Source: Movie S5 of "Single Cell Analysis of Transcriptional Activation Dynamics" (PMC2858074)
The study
The authors use 2-6-3 cells, a human U2OS osteosarcoma line carrying about 200 copies of an inducible reporter transgene at one site on chromosome 1. They switch the transgene on with a drug-controlled activator and film fluorescently tagged regulatory proteins in single living cells.

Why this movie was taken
It examines Brd4, a protein with two bromodomains that binds acetylated lysines, alongside the activator. Both were transiently expressed. Red is Cherry-tTA-ER, a VP16 activator fused to a tamoxifen-responsive estrogen receptor domain and built to bind repeats in the transgene. Green is YFP-Brd4. The panels appear to be red, green and merge, left to right (not labelled). Spinning-disk confocal at 37°C; stacks of 6 planes, 0.5 µm apart, were collected every 1.5 min for about 40 min (the file has 32 frames). Tamoxifen (1 µM) was added just after the first time point. No clock or scale bar is printed.

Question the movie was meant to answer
After tamoxifen, does the distribution of the activator or of Brd4 change, and if so where, and when relative to each other?

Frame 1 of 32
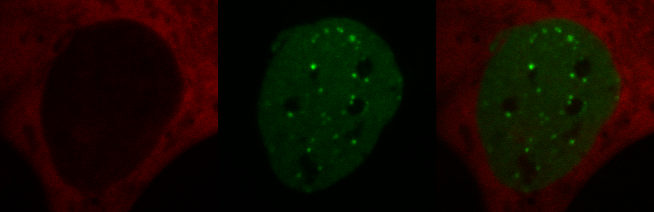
The cell is holding its activator away from its target gene. Cherry-tTA-ER fills the cytoplasm and is nearly absent from the nucleus, as expected before tamoxifen: in other work, Hsp90-containing chaperone complexes hold unliganded receptor-domain fusions inactive. Tamoxifen should release the activator to enter the nucleus and bind the tet operator repeats in the roughly 200-copy array, where its VP16 domain can recruit coactivators, including histone acetyltransferases. Brd4 reads acetylated lysines through its bromodomains and is known to help bring in P-TEFb, the kinase that promotes elongation by RNA polymerase II. The experiment therefore asks whether Brd4 gathers at the array, and how soon after the activator.

YFP-Brd4 is already nuclear. A diffuse pool spreads through the nucleoplasm, consistent with broad chromatin binding and free protein, and is depleted from dark round areas that are probably nucleoli. Brd4 also concentrates in many small foci, several beside these nucleoli and others near the nuclear edge. They may be acetylated chromatin, or assemblies favoured by overexpression. No activator focus marks the array, so none of these spots can be assigned to it. Pre-existing foci mean that Brd4 recruitment will have to be judged by new accumulation where the activator binds.

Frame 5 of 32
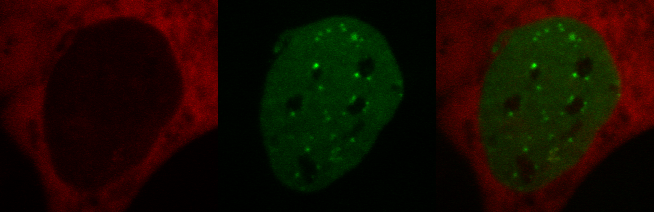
The first activator molecules have probably reached the transgene array, and Brd4 is gathering at the same place. About 6 min into the movie, Cherry-tTA-ER forms a faint, speckled cluster in the lower part of the nucleus, near its edge, and a loose patch of new YFP-Brd4 overlaps it. Nearly all the activator is still cytoplasmic and the nucleoplasm remains dark, so a small imported fraction is probably being concentrated by the array's many tet operators. The patchy shape suggests an array spread over several chromatin clumps.

Both proteins are just discernible here one frame earlier, at about 4.5 min: Brd4 as an open arc, and the activator so weakly that mainly its matching outline separates it from background. Within the 1.5 min sampling they arrive together, and a few dim activators could recruit enough acetyltransferase to create many Brd4 sites. A focal shift could also contribute, so persistence and growth will be the test.

Most older Brd4 foci are still visible, but they are already weakening against the nucleoplasm, from about 30 countable foci to 25, and this began before the array could be seen. The array therefore cannot be the only cause, and a wider change in where Brd4 sits is possible.

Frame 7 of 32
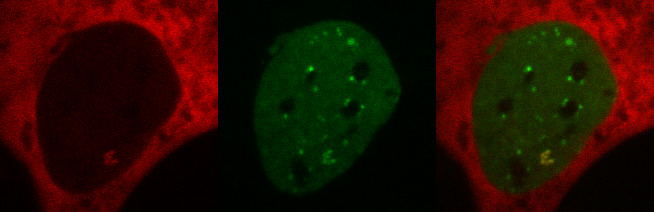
The activator is now occupying the transgene array clearly, and Brd4 is building up on the same chromatin. By about 9 min, Cherry-tTA-ER has sharpened from a faint speckle into a small, lobed structure, and YFP-Brd4 marks nearly the same lobes. Brd4 was already well defined there at 7.5 min, while the activator was still faint. The patch has persisted and strengthened over successive frames, so a passing focal shift now looks unlikely.

The close match in shape suggests that Brd4 loads along the activator-bound array, probably on histones acetylated by enzymes that VP16 recruits, although acetylation is not imaged and Brd4 could also arrive through other protein contacts. The nucleoplasm stays dark for activator, consistent with the operators capturing much of the little that has entered. The whole activator image jumps in brightness at 9 min, nucleus and cytoplasm alike, so that jump comes from imaging or display. The loading is still real: measured against the cytoplasm, array activator roughly doubles in this one step.

The older Brd4 foci continue to lose contrast against the nucleoplasm, and fewer remain countable. Brd4 is thus gathering at the array while it becomes less concentrated elsewhere, although nothing here shows that the same molecules move between them.

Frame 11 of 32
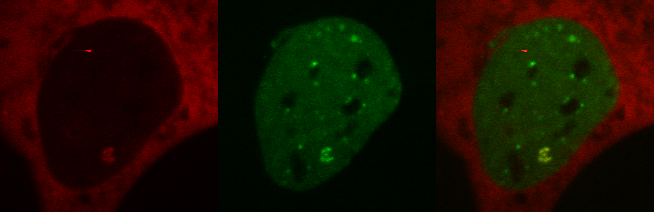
The array is still loading both proteins. Between 9 and 15 min, the loose YFP-Brd4 lobes become a denser, curved cluster, now one of the nucleus's most prominent Brd4 structures, and Cherry-tTA-ER follows the same curve. Brd4's excess over the surrounding nucleoplasm rises from about 0.8-fold to 1.2-fold, and array activator rises by nearly half relative to the cytoplasm. Continued accumulation fits a growing supply of binding sites, probably from VP16-recruited acetyltransferases. Individual Brd4 molecules are likely exchanging, since GFP-BRD4 in U2OS nuclei recovers from bleaching with a half-time of about 6 s (PMC4115480). The array changes shape only modestly, so large-scale unfolding is not evident.

Most activator remains cytoplasmic. The cytoplasmic drop at 15 min is not import: the nucleoplasm and array dim in step, and a bright streak in that frame has probably altered display scaling. Faint activator signal in a Brd4-poor patch elsewhere was present before the array formed, and is probably cytoplasm indenting the nucleus.

The older Brd4 foci keep declining: fewer than two thirds of the original spots remain countable and even the brightest has lost contrast. Focus could hide some, but a steady decline over ten frames is more than a focal flicker. Bleaching alone should not lower their contrast if Brd4 exchanges this fast with the nucleoplasm.

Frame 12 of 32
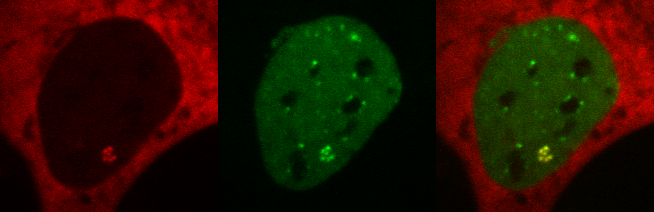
The array goes on loading both proteins, and its chromatin now looks like a compact cluster of small beads. At about 16.5 min Cherry-tTA-ER and YFP-Brd4 mark largely the same beads, which 1.5 min earlier were strung along a more open curve. The beads probably represent groups of transgene repeats folded into separate clumps, with activator and Brd4 concentrated on each. The change in outline could be local chromatin motion or a slight turn or focal shift of the array, so one frame is not evidence of compaction or unfolding.

Cytoplasmic activator returns to its earlier brightness as the bright streak disappears, supporting the view that the 15 min dip was a display effect rather than import. The array's activator brightens by more than the cytoplasm does, about a fifth more, so part of its gain is probably new binding, though a single step could include a focus change. Brd4 at the array also rises relative to the nucleoplasm. The nucleoplasm stays dark for activator. The main older Brd4 foci beside the probable nucleoli are still visible at reduced contrast.

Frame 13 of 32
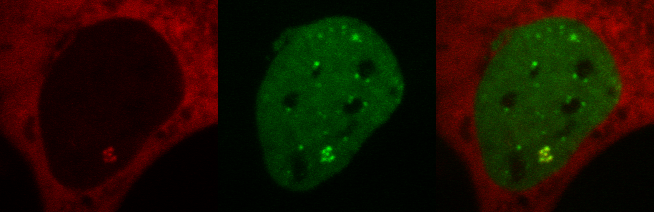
The array stays occupied by both proteins, its beaded organisation holds, and Brd4 edges up. At about 18 min Cherry-tTA-ER and YFP-Brd4 still mark nearly the same group of beads in nearly the same arrangement as 1.5 min earlier. That makes a single-frame focal accident less likely and supports the idea that groups of transgene repeats are folded into distinct clumps. Individual activator and Brd4 molecules could still be exchanging rapidly within this stable pattern, which these images cannot resolve.

No burst of import is evident. Activator signal falls in the cytoplasm, nucleoplasm and array in nearly the same proportion, so the drop is an imaging or display fluctuation, this time without an obvious bright streak, and activator on the array is unchanged. Brd4 rises slightly at the array while the nucleoplasm around it does not brighten. That is in the direction of further recruitment, but one small step could be noise. Older Brd4 foci beside the probable nucleoli remain visible, though weaker than at the start.

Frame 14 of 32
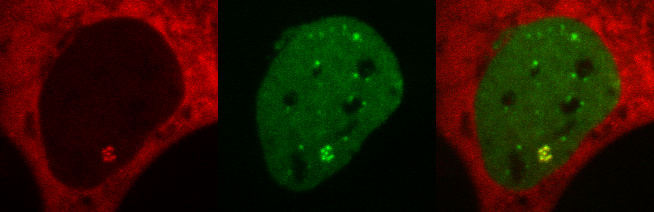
The array holds its pattern while loading continues slowly, if at all, over this single step. At about 19.5 min Cherry-tTA-ER and YFP-Brd4 still share the same compact group of beads, now in a third consecutive frame, so this clumped arrangement is stable over at least 3 min. A stable outline need not mean that binding and release are balanced, because molecules can exchange or accumulate on the same clumps.

Activator signal rebounds in the cytoplasm, nucleoplasm and array together, which supports reading the 18 min dip as an imaging fluctuation rather than import or loss of protein. The array recovers at least as much as the cytoplasm, so it has lost no activator and may have gained a little. Most activator remains outside the nucleus. Brd4 brightens at the array and across the nucleoplasm in nearly the same proportion, so this change is not good evidence of new Brd4 binding. The main older Brd4 foci beside the probable nucleoli are still visible.

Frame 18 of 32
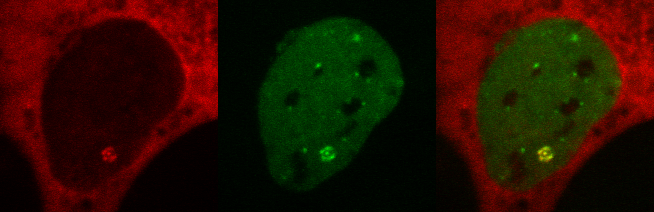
The array keeps both proteins and gains slightly more of each, while Brd4 becomes still less concentrated at its older sites. Cherry-tTA-ER and YFP-Brd4 keep the shared beads through about 24 min. At 25.5 min the beads look more joined into a ring around darker gaps, with a bead near its centre and Brd4 tracing the more continuous outline. The transgene clumps may be loosening or shifting, but the ring is new in this one frame and could reflect a slight turn of the array.

The older Brd4 foci beside the probable nucleoli and near the nuclear edge continue their long decline. About half the spots countable before tamoxifen remain, and their summed excess is about a quarter of its starting value. Brd4 is shifting its balance from these foci toward the array and nucleoplasm, but the decline began before array loading, so competition from the array cannot be the whole cause. Changes of focus add to the loss of small foci.

The nucleoplasm looks slightly brighter for activator at 25.5 min, but so do the probable nucleoli, by as much or more. That fits blur from cytoplasm above or below the nucleus better than import.

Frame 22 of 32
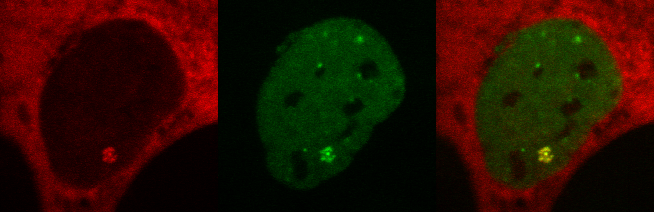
The array takes on more of both proteins up to about 30 min while its chromatin keeps rearranging locally. Array activator rises by about a quarter relative to the cytoplasm between 25.5 and 30 min, and Brd4 rises to about twice the nucleoplasmic level above its surroundings. The ring at 25.5 min gives way to short bars separated by gaps from about 27 to 30 min, then to a rosette of beads at 31.5 min. Cherry-tTA-ER and YFP-Brd4 follow each change together, so the underlying array is probably moving or turning through the focal plane while Brd4 stays on activator-bound chromatin. The cluster keeps roughly the same overall size over this interval, so the ring was not the start of sustained unfolding.

Both proteins dip at the array at 31.5 min. Their shared, one-frame drop as the outline changes fits focus better than release.

The older foci continue to thin out, with only about a third of the original number countable, though the brightest near the nuclear edge and above one probable nucleolus persist. A small one beside a probable nucleolus is lost by 28.5 min.

The nucleoplasm gains no clear activator, so the import suspected at 25.5 min remains unsupported.

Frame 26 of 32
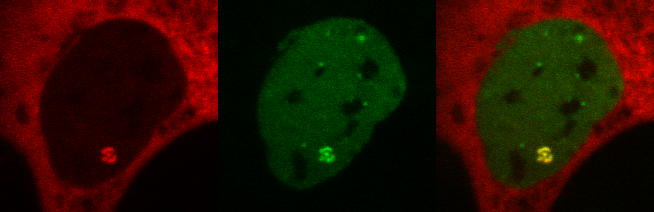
The array becomes still richer in activator, while Brd4 levels off at about twice the nucleoplasmic level above its surroundings. Relative to the cytoplasm, array activator recovers from the 31.5 min dip and by 37.5 min passes its 30 min level by about a tenth. Brd4 brightness swings across the whole nucleus, but its enrichment at the array stays within a narrow range once that is allowed for.

Cherry-tTA-ER and YFP-Brd4 share the rosette of beads from 31.5 to about 36 min, then both trace more joined, curved bars at 37.5 min. Both proteins cover about a tenth more area in that last frame than in the frames before. The transgene chromatin may be loosening modestly, although one step could also come from the clumps turning or shifting in focus.

At 37.5 min a small Brd4 focus appears beside a probable nucleolus, without detectable activator. It lies where an older focus was lost at about 28.5 min, so it is probably that focus returning to the imaged plane. Focus therefore explains some individual losses, but the remaining foci together keep weakening. The nucleoplasm gains no clear activator.

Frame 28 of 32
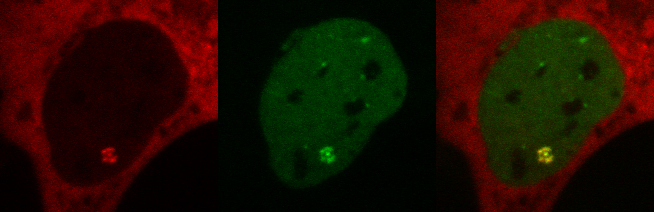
The array stays in its activator-bound, Brd4-rich state, and only its local chromatin arrangement shifts. The joined bars of 37.5 min open into a rosette of beads by 39 min, which persists at 40.5 min. Brd4 marks a clear central bead, where Cherry-tTA-ER is weaker, while the two proteins still share most of the surrounding beads. Brd4 may spread onto chromatin holding little activator, but blur or a small offset between channels could produce the same mismatch at this scale. Cluster size barely changes, so this still looks like clumps shifting or turning rather than unfolding.

Brd4 dims slightly across the nucleus at 40.5 min, along with most of its foci, so a specific loss from the array is not shown. The focus near the nuclear edge stretches in that frame, probably through motion or focus. The nucleoplasm stays dark for activator as cytoplasmic signal dips, so there is still no sign of bulk import.

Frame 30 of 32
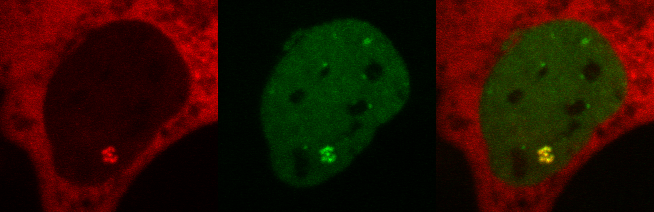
The array remains loaded with both proteins, at steady levels, while its chromatin clumps shift again. The rosette, with Brd4's distinct central bead, persists at 42 min, then by 43.5 min Cherry-tTA-ER and YFP-Brd4 both trace a fuller group of beads of about the same overall size. The central Brd4 bead no longer stands apart, so its earlier mismatch with the activator gives little support for Brd4 spreading onto activator-poor chromatin. Slight turning or movement through focus remains the likeliest cause of the new outline.

Brd4 brightens a little at the array, but also at older foci, and faint spots appear near the nuclear edge, so specific new loading is not shown. The focus that had stretched is rounder again, which fits motion or focus.

Activator signal rises across the cytoplasm, nucleoplasm and array together. A very faint nucleoplasmic signal is weaker over the probable nucleoli. YFP bleed-through can explain only a small part of it, because bright Brd4 foci leave almost no trace in the activator signal. A similar contrast existed before tamoxifen, so most of it is not newly imported activator, and bulk import is still not evident.

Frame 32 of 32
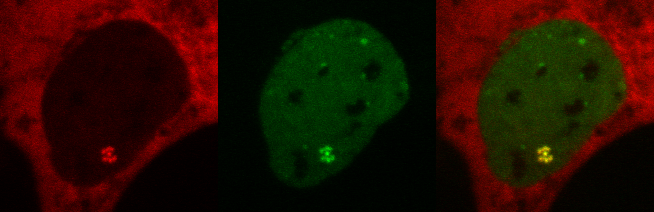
The array ends the movie still bound by activator and rich in Brd4, with no clear release. Cherry-tTA-ER and YFP-Brd4 share a lobed cluster at 45 min and a rosette of similar size at 46.5 min. Brd4's central bead stands out again, with some activator signal there too, so it probably belongs to the same activator-bound chromatin and comes and goes as the clumps shift. Brd4 dips slightly at the array in the last frame, and several small foci beside the probable nucleoli dim with it, while activator does not. One frame cannot separate this from focus.

Most activator remains cytoplasmic. The faint nucleoplasmic signal is still only about a quarter of the cytoplasmic one, close to its value before tamoxifen, so any free nuclear pool is small.

Over the whole movie, both proteins appear at the array by about 4.5 to 6 min and then accumulate gradually. Brd4 reaches half its final enrichment at about 11 min and levels off near 30 min. The activator reaches half at 14 to 15 min and levels off only near 37 min. Brd4 therefore fills ahead of the activator without clearly arriving first, as expected if each bound activator creates several Brd4 sites and these saturate early. Meanwhile the older Brd4 foci fade steadily. The persistence suggests that Brd4's binding sites are continually maintained, probably by VP16-recruited acetyltransferases.

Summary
Before tamoxifen, Cherry-tTA-ER is almost entirely cytoplasmic, while YFP-Brd4 fills the nucleus and forms about 30 small foci. Tamoxifen should free the activator from chaperones so that it can enter the nucleus and bind the array's tet operators. Both proteins first become discernible there at about 4.5 min and are clear by 9 min. They then accumulate gradually on the same chromatin: Brd4 levels off near 30 min and the activator near 37 min. The curved cluster resolves into shared beads by 16.5 min, and beads, rings and bars alternate until 46.5 min, the time given by frame number. The area covered by both proteins grows by about 30% after 9 min, which may reflect modest loosening, filling-in or focus. Brd4 probably binds histones acetylated by enzymes that VP16 recruits, although neither acetylation nor transcription was imaged. In a companion movie the acetyltransferase GCN5 gathers at the array with the same activator. Most activator stays cytoplasmic throughout. Brd4's older foci decline steadily, to under a third of their starting number.

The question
The movie answers this well for place and partly for order. A new activator cluster forms at one nuclear site, taken to be the array, and Brd4 gathers on the same chromatin. Frames 1 to 3 lack the cluster, frame 4 holds the first trace of both, and frames 5 and 7 show it forming. First arrival is simultaneous within the 1.5 min sampling. Filling is not: Brd4 reaches half its final enrichment at about 11 min and the activator at 14 to 15 min, measured against nucleoplasm and cytoplasm because display brightness varies between frames. That lead does not mean Brd4 binds first, since a few activators could create many Brd4 sites that saturate early. In the companion Brd2 movie the order is reversed, with the activator half-loaded at about 10 min and Brd2 at about 18 min. Each is one cell without a control, so neither the difference nor a need for tamoxifen or VP16 is established.

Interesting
Activator loads the array while the nucleoplasm stays near a quarter of the cytoplasmic signal, including out-of-focus haze. The operators may capture a small imported fraction, leaving little free activator. I am confident of the pattern, which the activator-only movie repeats, but less so of the cause. Calibrated imaging across tamoxifen doses, with FRAP and cells lacking the array, would test it.

Older Brd4 foci lose most of their excess signal while the array gains. Bleaching alone is a weak explanation, because GFP-BRD4 exchanges within seconds in U2OS nuclei (PMC4115480), and Brd2 foci did not fade this way in their movie. Competition from the array is not enough either: the decline starts before the array is visible and exceeds the array's gain in the imaged plane. Some foci leave and re-enter focus. Confidence in a real loss from foci is moderate, in its cause low. Full-volume measurements in untreated cells and cells expressing an activator without VP16 would help; JQ1 would test whether bromodomain binding holds the foci and array signal.

The array remains beaded as its outline changes. Groups of repeats may form separate active clumps that move together. The shared pattern is clear, but clump movement is only moderately likely. Faster three-dimensional imaging with an independent DNA label and nascent RNA reporter could separate movement from refolding and show which beads transcribe.

